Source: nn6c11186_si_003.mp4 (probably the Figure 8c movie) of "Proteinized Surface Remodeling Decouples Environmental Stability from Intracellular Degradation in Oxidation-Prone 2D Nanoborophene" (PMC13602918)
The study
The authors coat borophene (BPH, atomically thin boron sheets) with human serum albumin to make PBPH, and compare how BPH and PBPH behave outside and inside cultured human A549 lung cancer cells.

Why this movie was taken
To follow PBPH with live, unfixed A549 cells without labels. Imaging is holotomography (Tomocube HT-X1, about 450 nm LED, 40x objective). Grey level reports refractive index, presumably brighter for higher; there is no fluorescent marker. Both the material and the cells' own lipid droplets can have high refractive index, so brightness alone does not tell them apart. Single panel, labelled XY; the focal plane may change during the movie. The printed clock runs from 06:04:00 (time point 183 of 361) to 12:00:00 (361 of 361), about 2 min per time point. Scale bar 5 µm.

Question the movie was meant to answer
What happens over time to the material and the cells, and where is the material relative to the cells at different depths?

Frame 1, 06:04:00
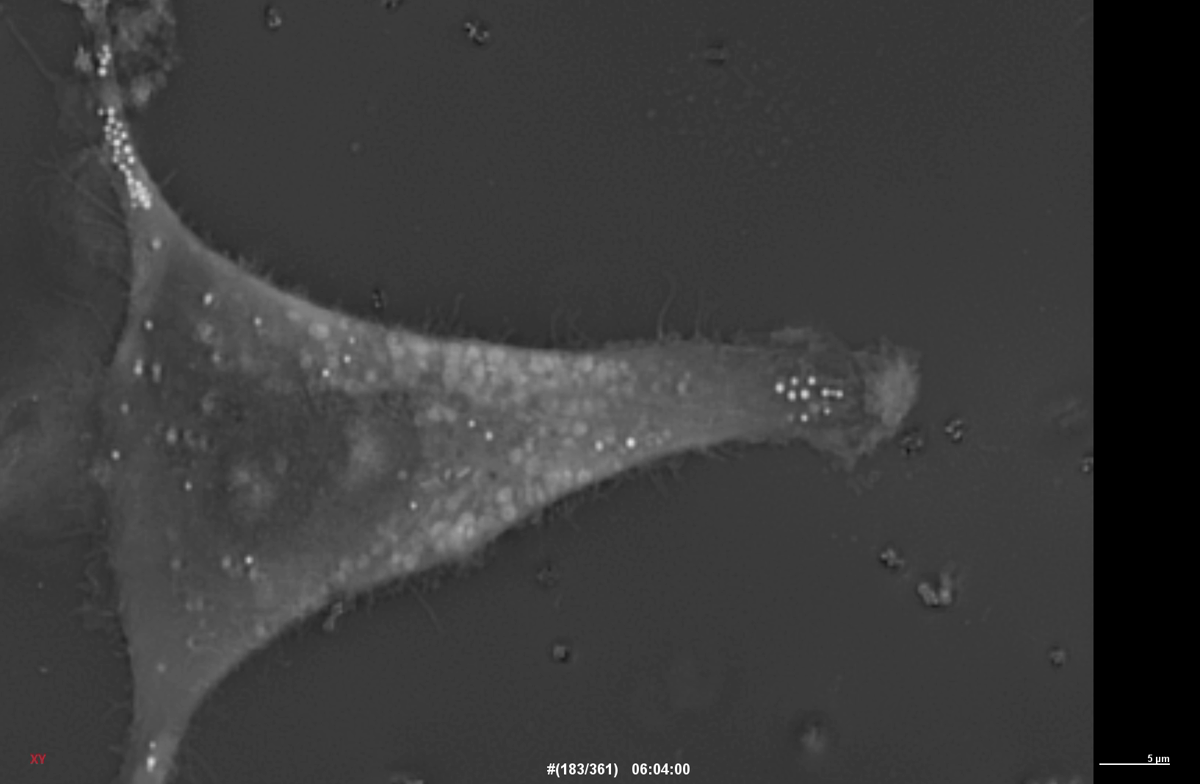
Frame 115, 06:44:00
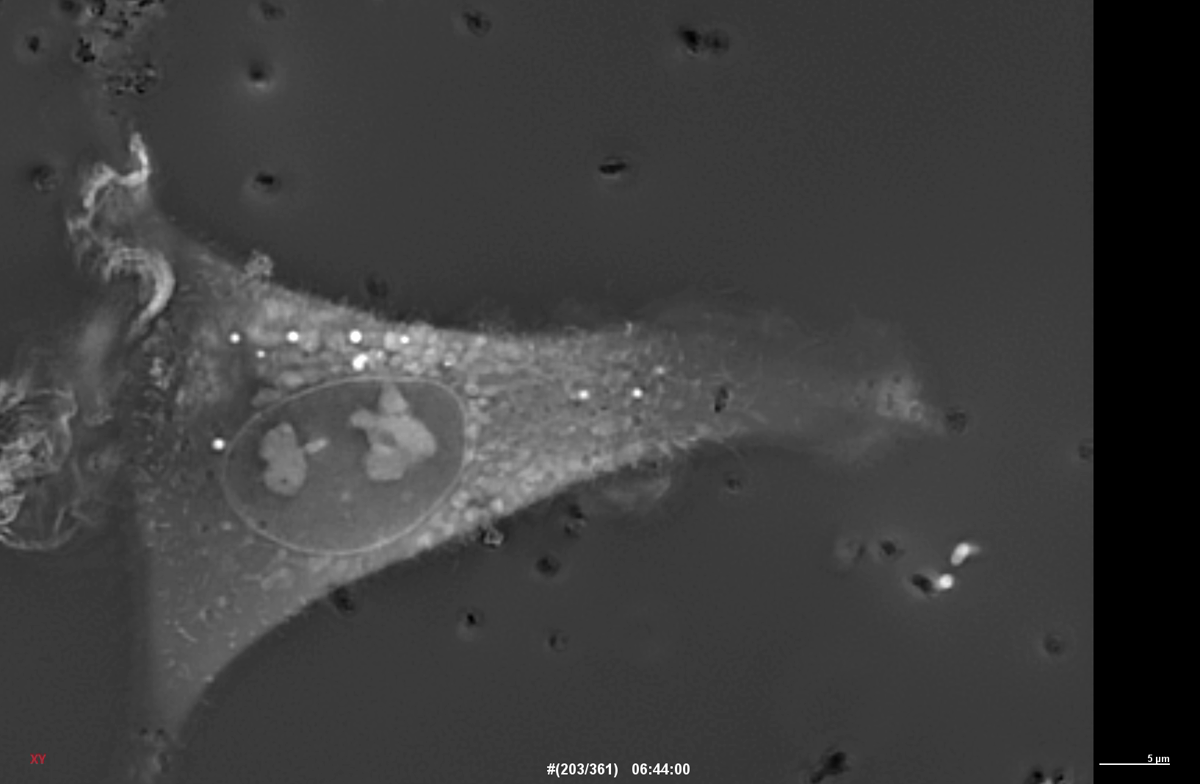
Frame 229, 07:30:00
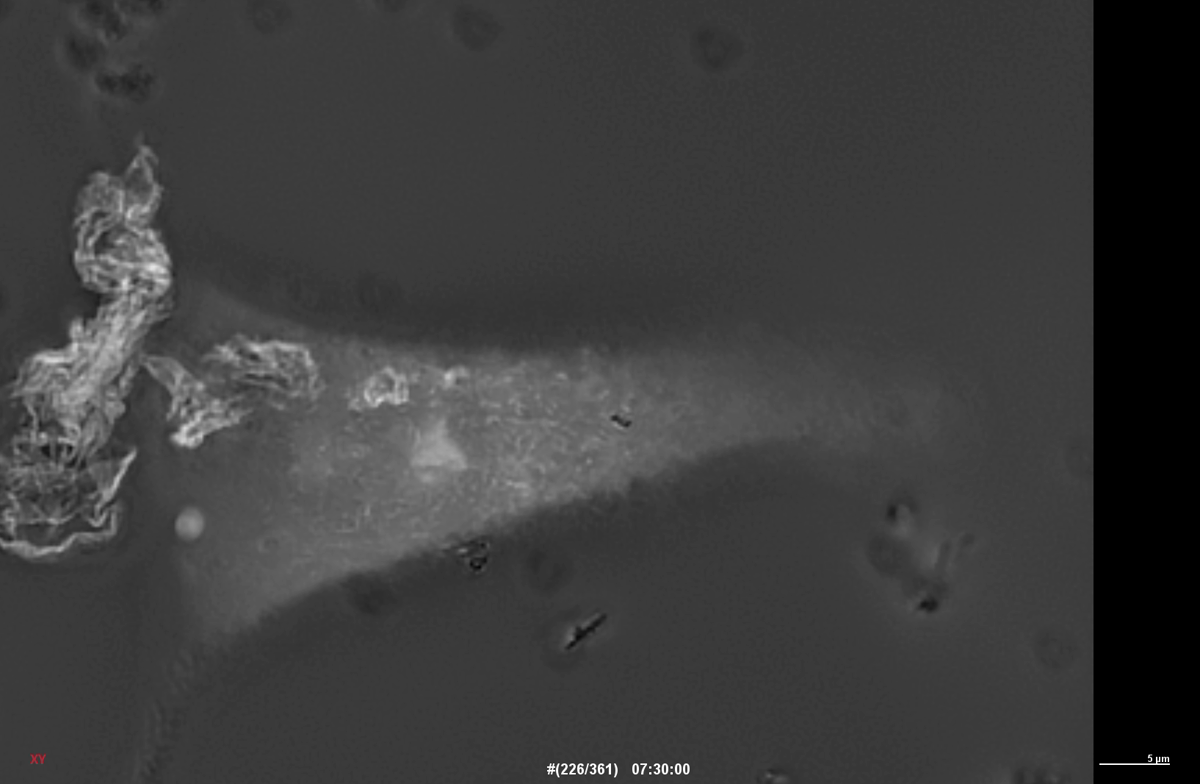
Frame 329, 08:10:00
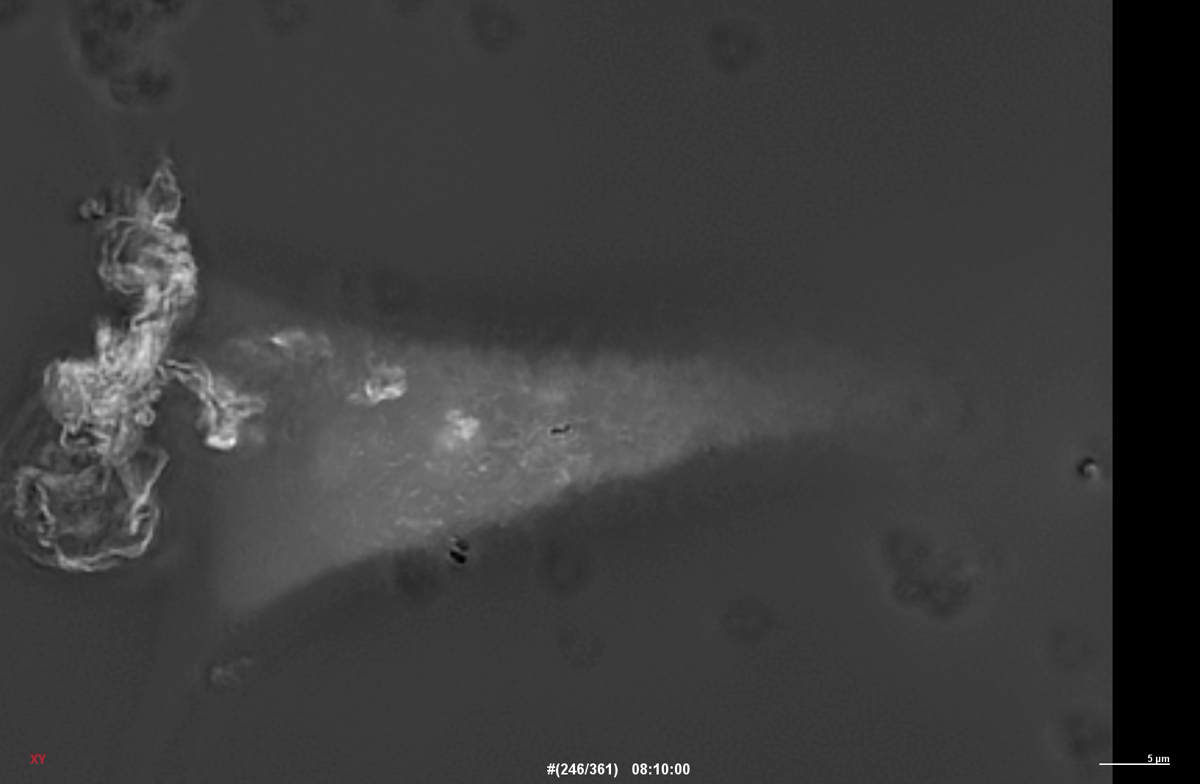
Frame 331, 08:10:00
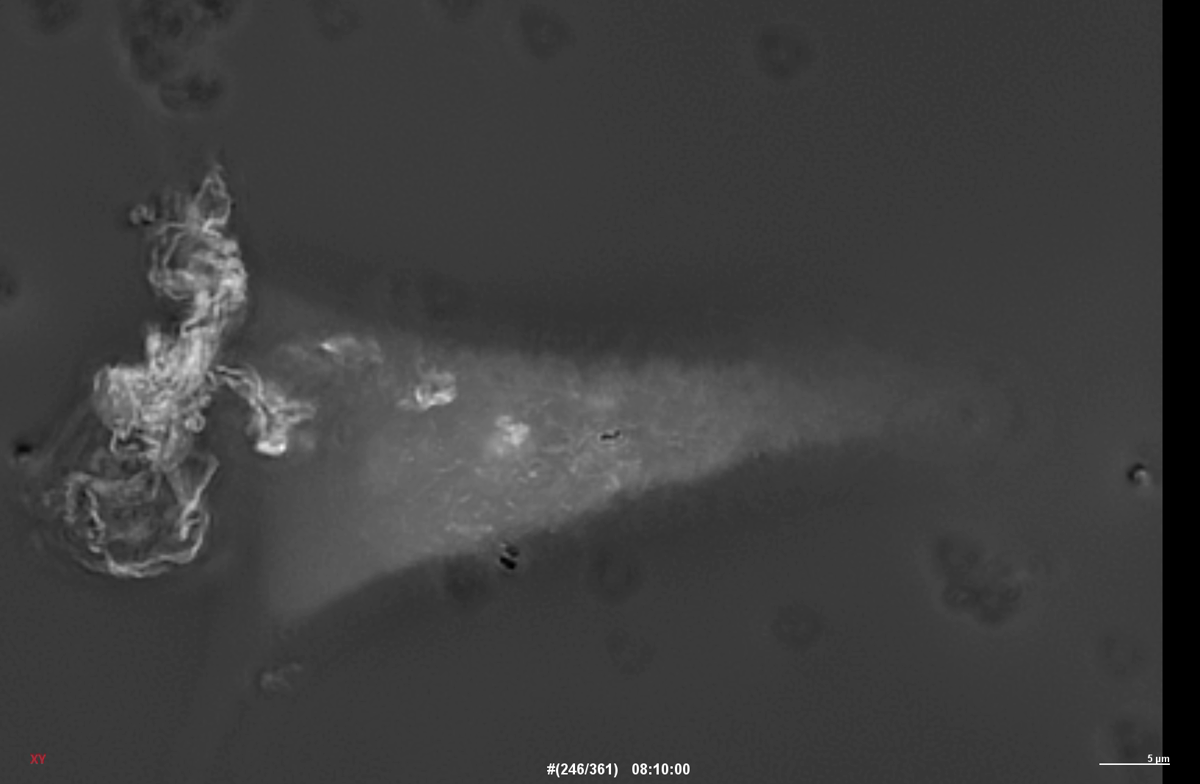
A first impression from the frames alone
A tip ruffle gathers a substrate clump within minutes and the cell carries it steadily toward the nucleus. Seen: the lamella spreads against a clump at about 06:06-06:08. The clump reappears behind the rim by 06:12, about 8 µm inward by 06:20 and about 13 µm by 06:44, then continues as a dark speck. Known: ruffles can capture particles, and cortical actin flow or motors can carry cargo inward. Inference: this may be active gathering of PBPH at a process tip. Membrane closure is not shown, and surface riding is at least as likely because the speck stays sharp at the upper surface later. The link between the clump and the later speck crosses a change of section, so identity should be tracked in the volumes.

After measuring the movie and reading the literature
Cell tip grabs clump, hauls it inward
In one cancer cell, a ruffling tip picks one particle clump about 2 µm wide off the dish and moves it about 25 µm toward the nucleus in two hours; the images cannot settle whether it rides on the outside of the cell or just beneath its upper membrane.

What is not tested comes first: no membrane label, actin drug, particle-free control or full volume is available. The mechanism, and whether the clump is inside or outside, are inferred. The count is one clump in one cell.

At 06:04 a clump about 2 µm across lies beside the ruffled tip of an A549 process. At 06:08 the lamella reaches it; at 06:10 it is inside the rim, and it then passes a group of lipid droplets. It is 7.9 µm in by 06:20, 13.7 µm by 06:44 and about 25 µm by 08:00. The motion is not steady: about 0.6 µm/min across the lamella, 0.1-0.2 along the shaft with pauses, then almost none near the nucleus. Drift is at most 0.9 µm.

The first reader doubted identity across the section change. Movie si_002 shows the same cell and clock at other sections. The clump is dark there, and hand-picked displacements agree with the main movie within 0.5 µm from 06:06 to 06:26. Same-clock section changes in the main movie also leave it in place. At 06:30-06:34 ruffles hide it, a short gap.

It sits high in the cell. At 06:46 and 06:52 it is faint in the plane of sharp droplets and strong above; clumps on the dish blur while it stays sharp. Against a purely outside position, at 06:52 its contrast peaks where cell texture is still clear and drops one section change later. I put riding on the outer surface at 65% and an enclosed compartment under the upper membrane at 30%. Gathering is supported; entry is neither shown nor excluded.

The behaviour is classic. Beads on lamellipodia travel to the nucleus with actin flow, which slows in the lamellum (PMC5299216); virus particles do likewise on protrusions (PMC2518865); the attached-or-internal ambiguity in A549 is known (PMC5634699). Only the cargo and the long label-free track are new.

The paper's movie titles mention scavenging, but the passages read give no such track. Figures 8 and 9 were not supplied and were read only as captions. The order of titles suggests this file may be pristine BPH, so nothing here bears on the albumin coat. Of three independent movies, none gave a tracked repeat (0 of 3); si_008 only shows similar clumps on a cell's upper flanks. A membrane dye with full volumes, and a non-toxic actin inhibitor, would decide.

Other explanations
1. Enclosed by the ruffle (macropinosome or phagosome) and moved inside, just under the upper membrane: about 30%. For: ruffle folds overlie it at 06:16-06:26 in si_002; contrast peak at a textured plane at 06:52; the paper's inhibitor data favour macropinocytosis for PBPH. Against: no closed vesicle resolved; above the droplet-rich plane; looks like free clumps. Axial resolution of about 0.95 µm cannot separate this from surface riding.
2. Two objects joined by the section change: under 3%. Against: matching tracks in two section sets and same-clock pairs.
3. Drift or section tilt: under 2%. Against: drift at most 0.9 µm versus about 25 µm; neighbours stay by eye.
4. Tip retracting or cell sliding under a fixed clump: under 3%. By eye the tip stays near x 930-950 while the clump moves; not measured.
5. Cargo is debris, not borophene: cannot be excluded; changes the cargo's name, not the motion.

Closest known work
Nearest: PMC5299216 (opened, passages). Poly-lysine beads on the lamellipodial edge of 3T3 fibroblasts travel on the surface toward the nucleus at 46.6 ± 23.3 nm/s (about 2.8 µm/min), matching actin flow and slowed by actin drugs; it states that the flow slows in the lamellum. Same: edge capture, rearward motion, slowing. Differs: trapped beads, about 4-5 times faster.
PMC2518865 (opened, passages): papillomavirus carried outside the membrane along HeLa protrusions to the cell body at 2.2 µm/min by actin retrograde flow. Differs: virus, thin protrusions.
PMC5634699 (opened, passages): TiO2 aggregates with A549 in time-lapse; unclear whether inside or attached; no ruffle haul tracked.
Left as new: only the cargo, and one long two-phase haul in label-free depth sections. PMC11507850 and PMC12914502: abstract openings only.

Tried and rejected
Two-object explanation: rejected by si_002. Drift: rejected on size, but one registration patch was invalid in x (image border). Second clump as a repeat: it left its site at 07:08 but could not be followed. si_004: a ring-shaped clump overrun by a lamella at frames 99-109 could not be followed. si_008: clumps on the upper flanks of a cell, but no pick-up seen. Lipid droplets as the moving object: it passes the droplet group, which stays behind. Clock-based search for late section jumps failed with the crop used, so late depth evidence and late speeds are not used.

